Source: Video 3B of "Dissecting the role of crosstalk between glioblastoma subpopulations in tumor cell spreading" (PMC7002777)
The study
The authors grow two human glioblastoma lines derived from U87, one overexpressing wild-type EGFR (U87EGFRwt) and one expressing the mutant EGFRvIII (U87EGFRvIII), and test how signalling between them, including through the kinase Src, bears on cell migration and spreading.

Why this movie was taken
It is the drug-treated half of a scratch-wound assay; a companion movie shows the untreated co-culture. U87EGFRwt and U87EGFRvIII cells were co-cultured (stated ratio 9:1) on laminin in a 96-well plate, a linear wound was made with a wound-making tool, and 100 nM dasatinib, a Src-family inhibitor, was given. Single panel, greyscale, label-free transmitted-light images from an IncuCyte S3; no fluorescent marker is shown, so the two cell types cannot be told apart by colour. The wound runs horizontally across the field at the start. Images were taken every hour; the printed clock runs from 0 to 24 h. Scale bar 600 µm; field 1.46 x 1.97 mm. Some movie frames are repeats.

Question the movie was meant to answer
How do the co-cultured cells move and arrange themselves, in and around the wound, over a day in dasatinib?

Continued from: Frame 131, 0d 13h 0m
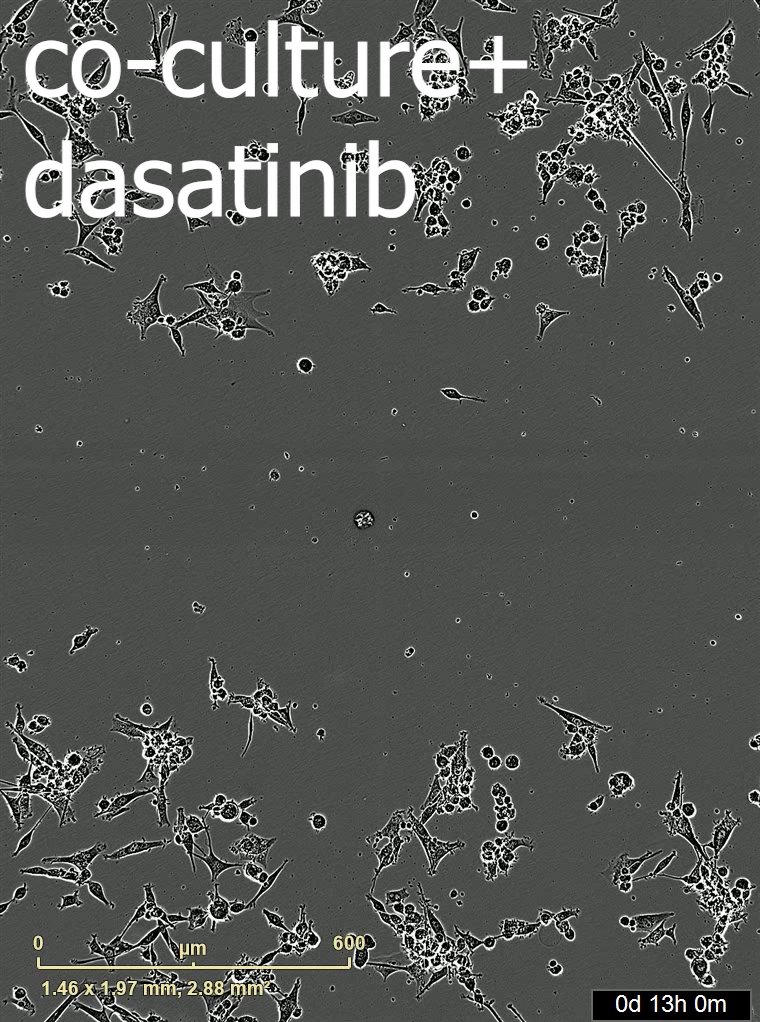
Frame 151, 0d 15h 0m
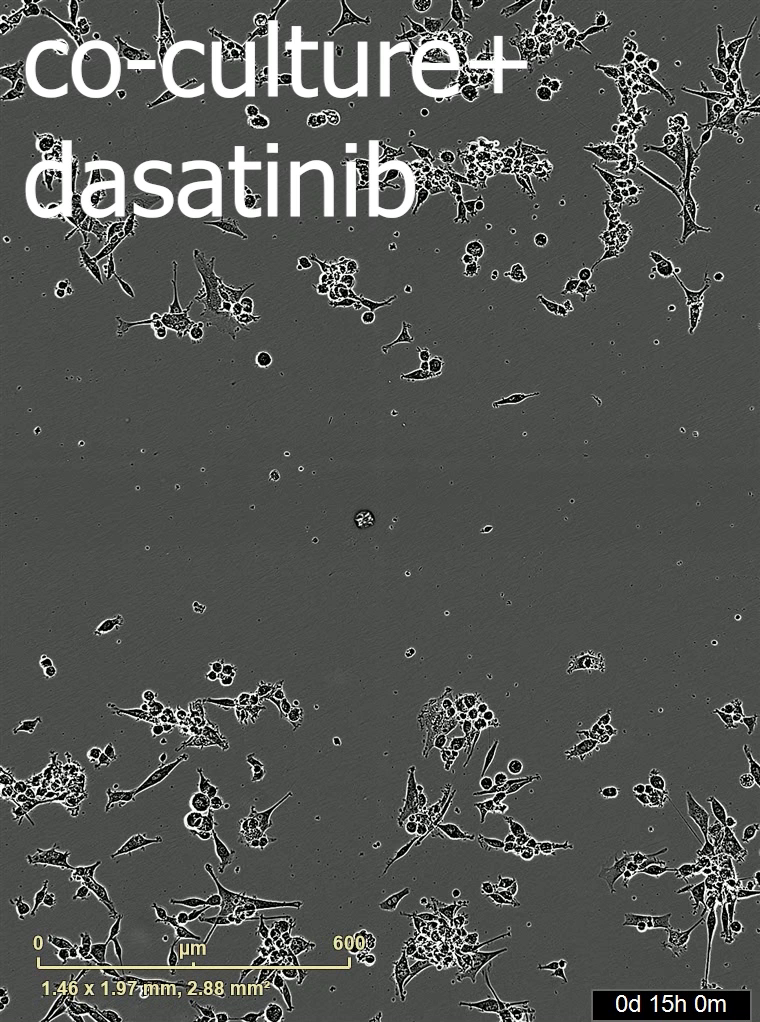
The co-culture is now taking its adhesion through quick, reversible cycles, while groups at the lower margin begin to gain ground. Cells covered about 6% of the lower half of the wound at 13 h and cover about 10% now, as a broad, lamella-edged cluster pushes roughly 80 µm inward; the upper half has barely changed. Linked cells can therefore advance together where their lamella grips laminin.

Two spindle or pointed cells at the upper front rounded by 14 h, then re-spread almost in place by 15 h, so rounding can be a pause between grips. The round refractile cell there stayed single through 15 h while shifting about 80 µm along the wound. That makes mitosis less likely and loose attachment more likely.

A small group, probably one followed from 13 h, moved over 100 µm deeper with a spindle at its front and rounded cells beside it, again suggesting that an attached cell can carry partners. The lone cell instead travelled roughly 120 µm along the wound, briefly three-pointed, with almost no net depth. At the lower margin, the persistent cell stretched, then shortened and advanced only about 30 µm.

Behind the upper front, clumps joined into chains, so my 13 h idea that adhesion was loosening aggregates holds only locally.

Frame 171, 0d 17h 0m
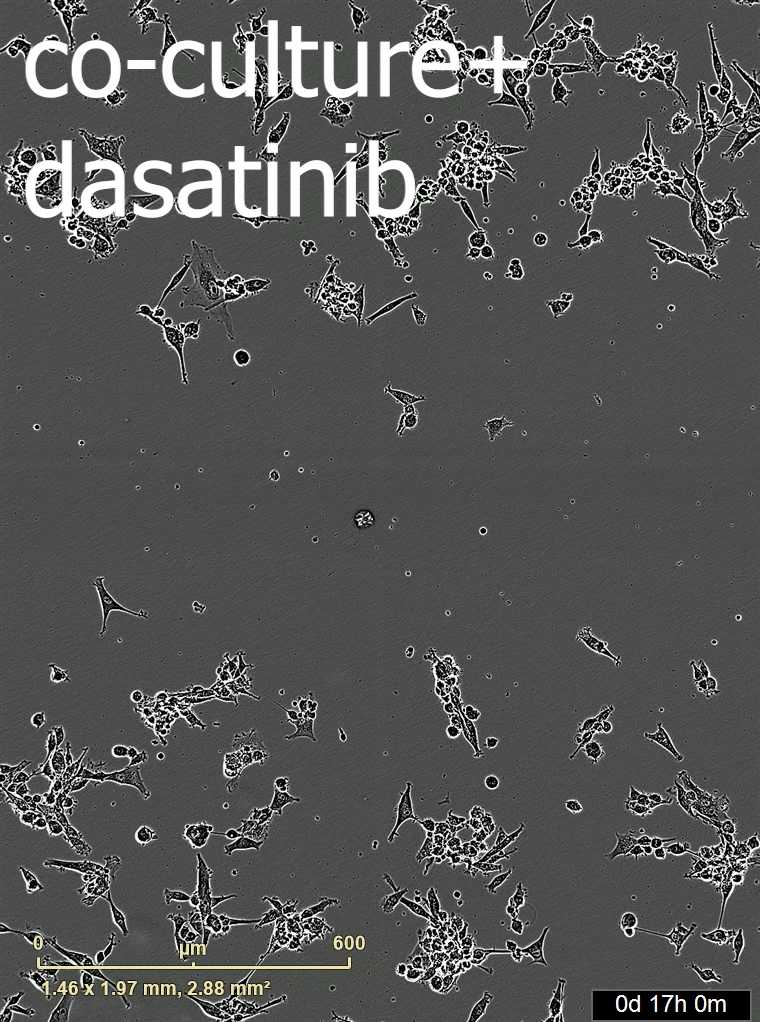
The co-culture can now turn a cluster into a directed strand, so cohesion does not always oppose entry. At the lower margin a broad, lamella-edged cluster tapered by 16 h, then drew out by 17 h into a column about 200 µm long, its tip roughly 80 µm deeper. Its cells probably kept their contacts while a few leading protrusions gripped laminin. A nearby group did the reverse, linking with neighbours by 16 h and then contracting into one aggregate.

Steering remains brief. The persistent lower cell gained about 40 µm by 16 h, then stalled as it spread into three points, consistent with competing protrusions. The lone upper cell moved about 40 µm deeper, then became star-shaped. The small group ahead of that margin went about 80 µm deeper, but its rounded cells now lie foremost, weakening my idea that a leading spindle carries them.

Elsewhere at the upper front, a forked spindle withdrew its reach by about 100 µm and lay along the wound, while the former invaders' group extended long processes inward.

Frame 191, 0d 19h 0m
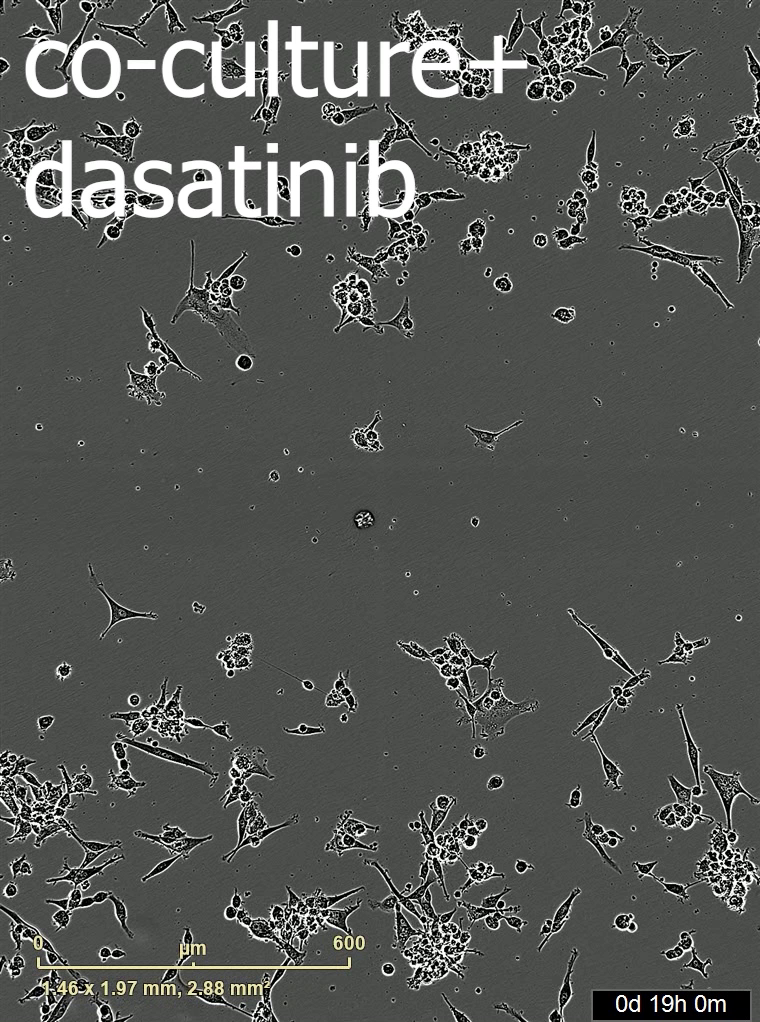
Collective entry changes shape more readily than it keeps direction. At the lower margin, the column contracts into a cluster by 18 h without losing its depth; by 19 h a spindle points from one end and a broad lamella spreads at the other, with little new ground. My 17 h "directed strand" was therefore a brief elongation. Cells pulling on shared contacts in different directions probably undo its polarity.

At the upper front, a chain beside the former invaders' group does go on, its tip reaching about 60 µm deeper by 18 h. By 19 h a broad-edged cell lies spread at its front, still next to the strand behind, so the chain has gained a new lamella but no further depth.

Lengthening also outpaces travel. The persistent lower cell extends its three processes but barely moves, as if equally anchored protrusions compete. Farther along, a spindle roughly doubles to 190 µm, its tip gaining about 40 µm while its rear meets other cells. Weak rear release, perhaps from slowed Src-dependent adhesion turnover, could explain this.

The small upper group rounds by 18 h, then re-extends a process after shifting about 70 µm, mostly along the wound. Most of the wound remains empty.

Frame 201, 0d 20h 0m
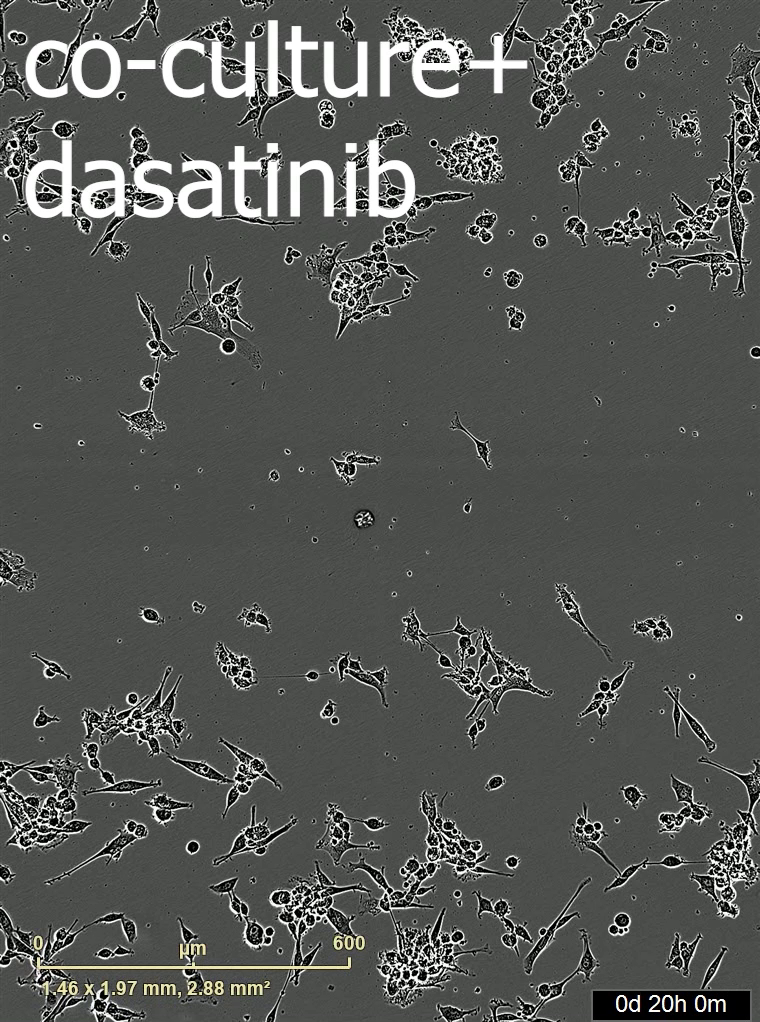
The co-culture pushes single cells and linked groups deeper this hour, and rear release clearly still works. Near the lower margin, the long spindle leaves the cells at its rear and moves about 50 µm inward with a broadened front. That weakens my 19 h suggestion of poor rear release, at least for this cell.

The lone upper cell swaps its three-pointed form for a spindle aimed into the wound, its tip roughly 40 µm deeper, so losing competing protrusions probably restored polarity. The persistent lower cell apparently does the reverse, pulling in all three processes to become a compact body.

At the upper front, a broad-edged cell advances about 70 µm while a thin strand with a rounded cell still ties it to spindles behind. The small group ahead also gains about 60 µm. Farther back, a clump joins its neighbouring strand, so regrouping continues and most of the wound remains empty.

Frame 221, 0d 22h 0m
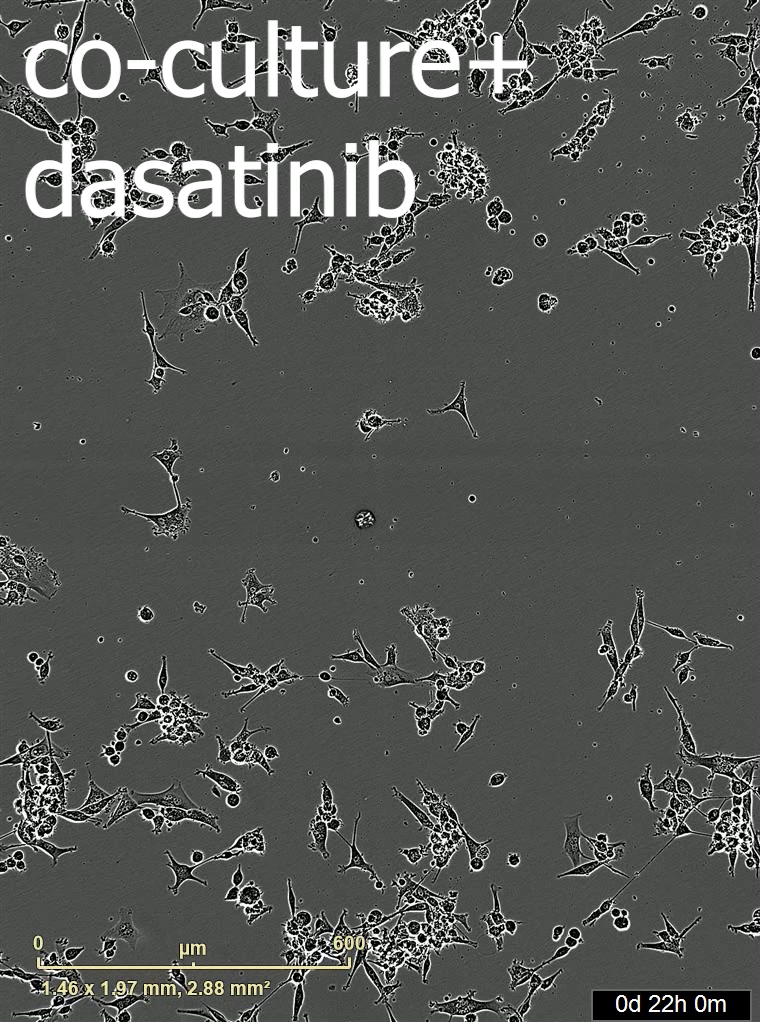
The co-culture makes its deepest paired entry of recent hours while other invaders reverse. At the upper front, the broad-edged cell advances nearly 200 µm over two hours. Its link to the spindles behind parts by 21 h, but the rounded follower stays attached and has apparently spread by 22 h. A leader with a strong lamella can therefore keep a partner in dasatinib, probably because the weaker rear contact gave way first.

The lone upper cell compacts and backs up about 50 µm by 21 h, then regains three points by 22 h with its body about 85 µm short of its 20 h position. The small group beside it rounds and withdraws roughly 80 µm.

Over 300 µm beyond the lower margin, a broad, lamella-edged group spreads into view from the side of the field, reaching about 110 µm in by 22 h. Some of the deep cells therefore did not come straight from the margins seen here.

Near the lower margin, the long spindle apparently flips polarity: by 21 h its body has moved back onto a neighbouring group, leaving a thin process toward the wound. My 20 h reading of escape was thus temporary. Nearby, the branched aggregate opens into a chain joining its neighbours, while a compact body farther along moves about 50 µm inward and re-spreads. Motility persists, but direction remains unstable.

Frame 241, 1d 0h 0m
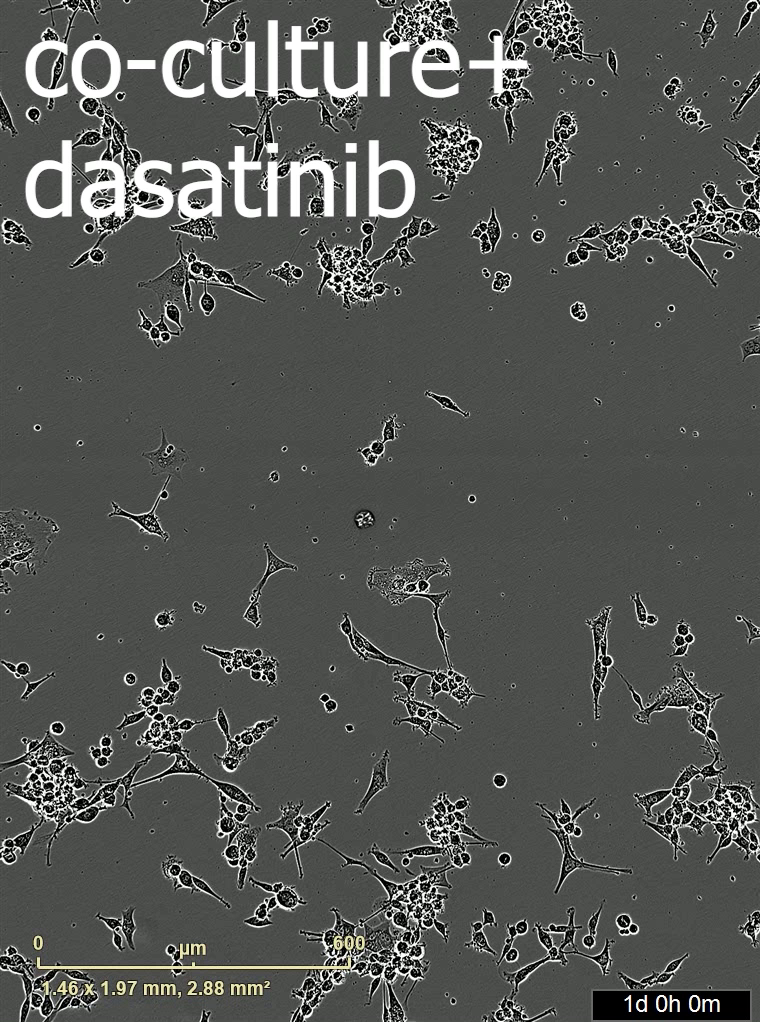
The day in dasatinib ends with cells still able to protrude, contract and link, but with no coordinated closure. At the lower margin one cell spreads a lamella about 130 µm wide by 23 h and 160 µm by 24 h while advancing roughly 80 µm, carrying rounded partners and stretching a link to the cells behind, which an elongated cell occupies by 24 h. Broad laminin contact probably gives it enough traction to pull against its neighbours.

The upper leader pushes about 75 µm deeper by 23 h, the farthest reach of any cell followed from that margin. It trails one straight process toward its follower and another, about 140 µm long, backward and to the side. By 24 h it has given back that gain and shortened both, while the follower has flattened in place. Tension along anchored processes probably drew it back.

The lone upper cell compacts, then re-forms a spindle. Behind the pair, an elongated group at the margin rounds up and withdraws about 90 µm, as nearby strands gather into a clump.

Most of the wound stays open, with cells covering about a seventh of it. In the untreated companion culture, separate spindle cells are spread right across the wound by now and cover about half, so the failure to fill goes with the drug.

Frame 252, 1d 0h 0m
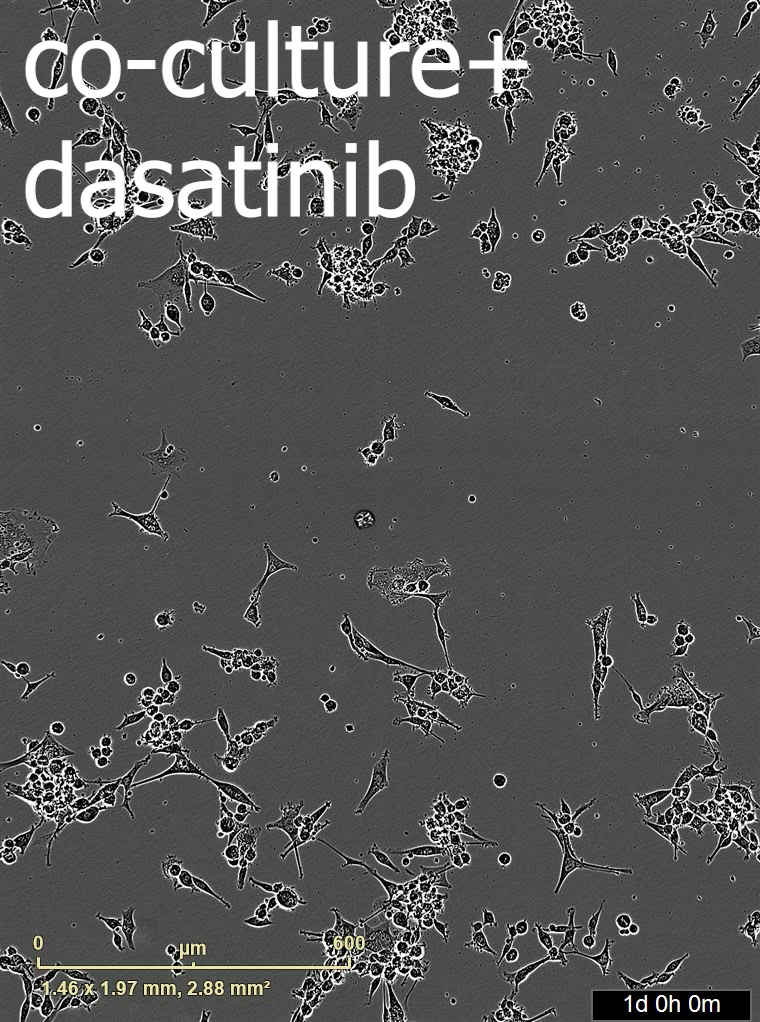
The cells show no further movement here because the clock stays at 24 h and every cell keeps its position, outline and contacts: this is the same hourly image held, not cells that have stopped moving. Even the thin process tying the broad lower cell group to its elongated neighbour is unchanged, though such links have usually been remodelled within an hour or two.

The endpoint therefore adds no new evidence about dasatinib. It leaves the co-culture as a mixture of compact clumps, linked strands and spread single cells, with scattered entrants in a mostly open wound, unlike the dispersed cells that fill the untreated wound at this time. Laminin adhesion and protrusion clearly persist in many cells. Poorly sustained direction, perhaps from altered Src-dependent adhesion signalling together with pulling by neighbours, remains my best guess for how the drug prevents closure. The separate roles of the two EGFR lines cannot be settled from these unlabelled cells.

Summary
U87 glioblastoma cells migrate by gripping laminin through integrins, protruding, and pulling up the rear with myosin. Src-family kinases normally help turn over their adhesions. Here an open network of well-spread cells flanked an empty wound almost 0.9 mm wide at 0 h. By 2 h many cells had retracted and rounded into singles and grape-like clusters, most of the rounding coming in the first hour. From 4 to 7 h some re-spread, although dasatinib was presumably still present. For the rest of the day, groups formed chains, contracted, split and merged, and single cells switched between spindle, three-pointed and round forms. Wound entry began as isolated, often reversed excursions, first from the upper margin. From about 13 h the lower margin took over and gained ground as scattered cells and groups, some roughly 350 µm beyond its start by 24 h. The upper margin's main front stayed close to where it began, yet one leader from it reached deepest, over 500 µm at 23 h, before partly backing up. Cells then covered about a seventh of the wound. Protrusion, contraction and cell-cell linkage all worked in the drug, but direction rarely lasted more than a few hours.

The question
The movie answers this well for the co-culture as a whole: early rounding (2 h), partial re-spreading (7 h), repeated clustering and linkage (11 h), then scattered single-cell and small-group entry, mainly from the lower margin (15 to 24 h). The cells did not advance as a sheet, and the wound did not close. The untreated companion movie makes a drug effect likely: its cells never rounded, entered from both sides within hours, and lay dispersed across the whole wound by 24 h, covering about half of it. An unwounded co-culture in dasatinib also clumped early, so the wound is not required. Limits remain: one field per condition, a somewhat narrower untreated wound (about 0.75 mm), no stated vehicle control, and no way to separate the EGFRwt and EGFRvIII cells. Hourly images leave many identities uncertain, and division may have contributed to late cell numbers.

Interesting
Rounding was fast and partly reversible. Dasatinib probably causes it, since untreated wounded cells stayed spread; cells may then restore adhesion through Src-independent integrin signalling. I am confident of the shape change and fairly confident of the drug's role, but not of the pathway. Vehicle and washout controls, with phospho-Src and phospho-FAK time courses, would test it.

Cells often moved as linked leaders and followers, and groups and single cells repeatedly reversed. Pulling through shared contacts may cancel individual polarity, but lone cells also stalled, so the drug may act on polarity itself. In fibroblasts, Src inhibition makes cells elongate into symmetrical spindles instead of polarising (PMC7912711). I hold this moderately. Blocking N-cadherin, inhibiting myosin mildly, or minute-scale tracking of single cells would separate the two. Labelling each line would show whether one tends to lead.

Entry was uneven: the lower margin filled about a fifth of its half of the wound, the upper only about 6%, and broad lamellae led several deep entries. Local density, wound damage to laminin, or a laminin-gripping subpopulation could explain this. I am confident of the difference in this field but not that it is general. Replicate wells, laminin staining and lineage-labelled tracking would test it.

